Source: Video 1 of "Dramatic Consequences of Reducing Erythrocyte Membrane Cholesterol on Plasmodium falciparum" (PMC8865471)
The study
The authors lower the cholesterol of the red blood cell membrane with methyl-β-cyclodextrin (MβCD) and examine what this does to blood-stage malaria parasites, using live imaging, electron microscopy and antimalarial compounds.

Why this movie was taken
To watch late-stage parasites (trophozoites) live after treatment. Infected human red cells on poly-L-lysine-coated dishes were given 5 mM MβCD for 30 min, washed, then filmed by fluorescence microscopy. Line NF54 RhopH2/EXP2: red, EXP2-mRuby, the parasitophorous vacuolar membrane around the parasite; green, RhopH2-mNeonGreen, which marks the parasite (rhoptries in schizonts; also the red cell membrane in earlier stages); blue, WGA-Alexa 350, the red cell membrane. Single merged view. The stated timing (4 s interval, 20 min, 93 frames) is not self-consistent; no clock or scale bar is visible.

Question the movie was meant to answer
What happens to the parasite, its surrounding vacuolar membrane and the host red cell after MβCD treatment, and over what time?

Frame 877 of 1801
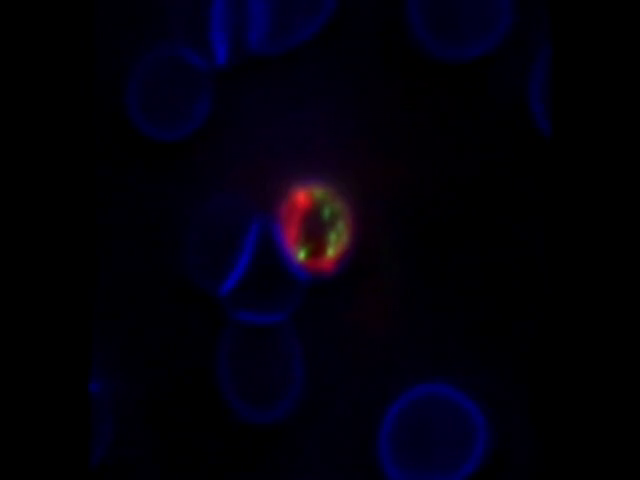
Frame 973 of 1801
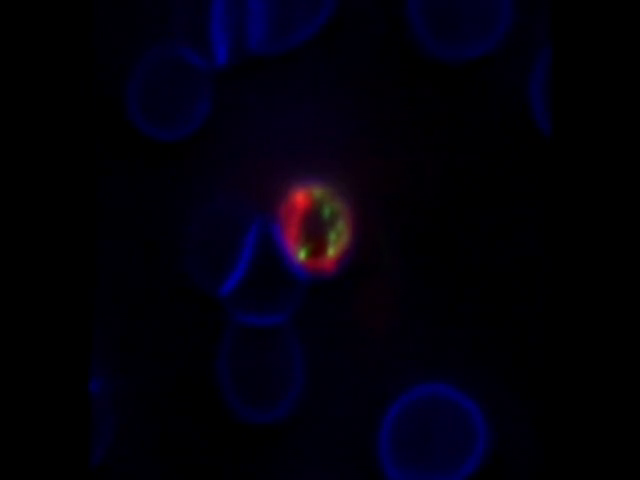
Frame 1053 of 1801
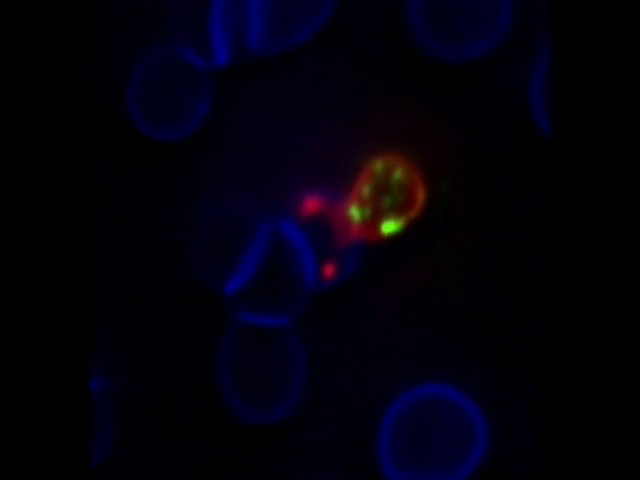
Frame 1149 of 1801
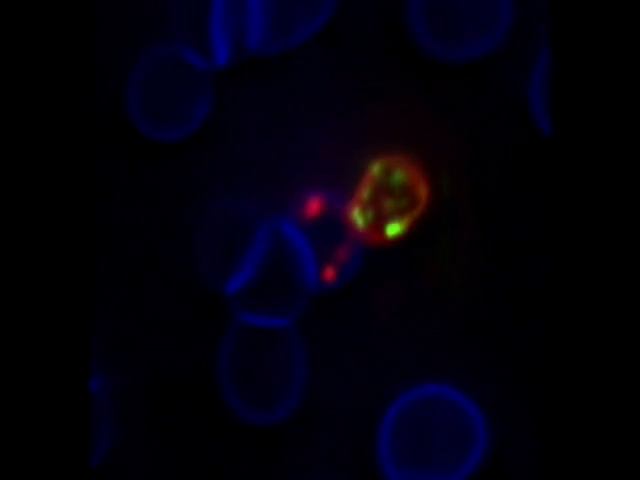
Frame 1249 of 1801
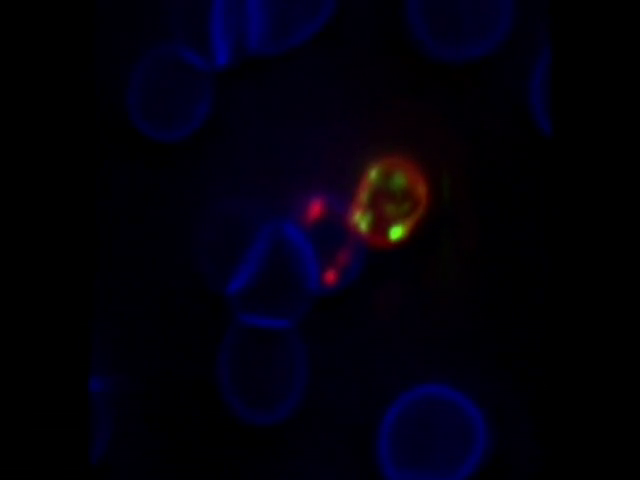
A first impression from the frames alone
The whole parasite is squeezed through a narrow host opening with no visible precursor. Seen: the parasite is fully enclosed until about frame 1000. One acquisition (frame 1029) shows it as an hourglass with a waist clearly narrower than the parasite, and the next (frame 1053) shows it outside at about its former size, with no separate merozoites. The vacuole does not round up first. Known: natural egress begins with vacuole rounding and PVM breakdown, then releases separate merozoites. Inference: cholesterol depletion leaves a host membrane and skeleton that fail at one site. A closing rim or recoiling skeleton could then push the parasite once its widest part has passed the opening. A one-cell movie without an untreated control cannot prove that MβCD was the cause.

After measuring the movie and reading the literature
Malaria parasite pops whole from its host cell
After cholesterol is stripped from the red cell, a late-stage malaria parasite pops out whole within seconds (2 of 2 filmed late-stage cells), which the source paper already reports and pictures; the narrow waist rests on one image in one colour, and "no precursor" holds in only 1 of the 2 cells.

The first reader saw a whole parasite squeezed from its red cell through a narrow opening without warning. The exit is real and is the headline of the source paper. The narrow opening and the lack of warning are weaker than they looked.

Against first: the waist is in one image of one cell and in one of two parasite colours. Green narrows to 46-51 px at the host edge against 67-75 px on either side, but only at low thresholds; higher ones fall into gaps between green spots, and red has no waist at any threshold. In that image 78% of green but 21% of red is beyond the host edge. Colours taken one after another, or a body running ahead of its vacuole membrane, would both do this, and capture order is not stated. 'No precursor' holds in 1 of 2 cells.

What is seen: the file has 37 acquisitions, and exit takes three of them, printed in Fig 2A at 233, 237 and 241 s. The body keeps its outline area (about 5050 px before and after) with no loose merozoites. Two red pieces stay behind. A whole late-stage parasite leaves in 2 of 2 filmed cells, this one and Video 2, and the one filmed ring-stage parasite stays in. The paper counts about 70% of late stages and no rings out.

Precursor: here shape and position are flat for 20 acquisitions. In Video 2 the red outline rounds, eccentricity 0.55 to 0.41, although green barely changes. I first read a slide along the host rim there too; a better registration shows parasite and host moving together, so that is withdrawn. Video 2 also had cytochalasin D, which alters the vacuole by itself.

Untested: that a hole closes or the skeleton recoils. In Video 2 the host springs back as the parasite leaves, but neighbours rebound too; in the main movie the host shifts toward the exit and stays. Cytochalasin D does not stop exit, PfATP4 or PfNCR1 inhibitors largely do, and treated ring-stage hosts admit phalloidin without losing their parasites. A weak membrane is not enough, and the authors leave the force unexplained. I found no filmed untreated late-stage control.

Nearest outside the source is extrusion of swollen vacuoles after ionophore (PMC3564835). What is left is one waist image and one rounding cell: a small lead needing many cells, fast imaging and simultaneous colours.

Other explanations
1) Composite artefact: separate DAPI, FITC and TRITC filter sets imaged one after another while the parasite moved. About 60% for the red-green mismatch; capture order is not stated. Alternative, about 40%: the body runs ahead of its vacuole membrane.
2) Apparent waist from sparse green label: about 30%. For: collapse above threshold 20 and no waist in red. Against: stable position at thresholds 12-20 and at the host edge.
3) Natural egress brought forward: about 10%. Against: one rounded body, no merozoites, host outline kept. For: rounding in Video 2. No inhibitor test.
4) Osmotic or vacuole swelling: about 25%. For: ionophore extrudes swollen vacuoles. Against: no rise in outline area before exit in 2 of 2 cells and the authors' argument; a 2D outline would miss a small volume gain.
5) Light or poly-lysine stress as sole cause: about 10%. For: steady bleaching. Against: also found by Giemsa smear and electron microscopy.
6) Focus or drift: below 3%. 7) Wrong movie: below 3%; Fig 2A shows this cell as Video S1 and the other file has Video 2's 11 acquisitions.

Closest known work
PMC8865471 (opened): the source and nearest; same event, same frames. Left over: the waist measure (1 image) and the rounding in Video 2 (1 cell). It cites an earlier fixed-cell study of MβCD release (refs 12/13; not found in searches, not opened).
PMC3564835 (opened in passages): nearest outside the source. Ionophore-treated immature P. falciparum schizonts show swollen vacuoles 'frequently extruded' from haemolysed red cells. Same: vacuole-enclosed parasite leaves whole. Differs: haemolysis, swelling, trigger. Normal pre-egress shape change lasts 6.8 min.
PMC5824807 (opened in passages): P. berghei gametocytes slide out through a single host pore that then widens. Differs: natural egress, vacuole vesiculates first.
PMC11731718 (opened, abstract passages): vacuole rounding is the first step of natural egress.
PMC4058088 (opened in passages): 1.2 mM MβCD collapses the cholesterol gradient; no lysis seen.

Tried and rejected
Sliding of the Video 2 parasite along the host rim before exit: withdrawn. Circle fits gave 5-6 px, but the fitted radius itself changed 53 -> 49 px; template matching of the host rim gives (-9,-11) px against (-7,-12.5) for the parasite, leaving about 2 px. The template method recovered a known shift exactly.
Green width 38 px at threshold 35 as a firm waist: withdrawn, the minimum moves to a label gap.
Frames 1001-1052 as several time points: one held image. Area fall before exit as shrinkage: mostly bleaching, small with an adaptive threshold. Saturation: at most 3 red and 19 green pixels. Blue texture in the extruded body as membrane: it mirrors green spots with codec blocks. Radial host-edge measure: unreliable, jumps 47-83. One registration script failed. Waist in micrometres: no scale bar. Searches for cyclodextrin, squeezing and intact expulsion found no closer paper.

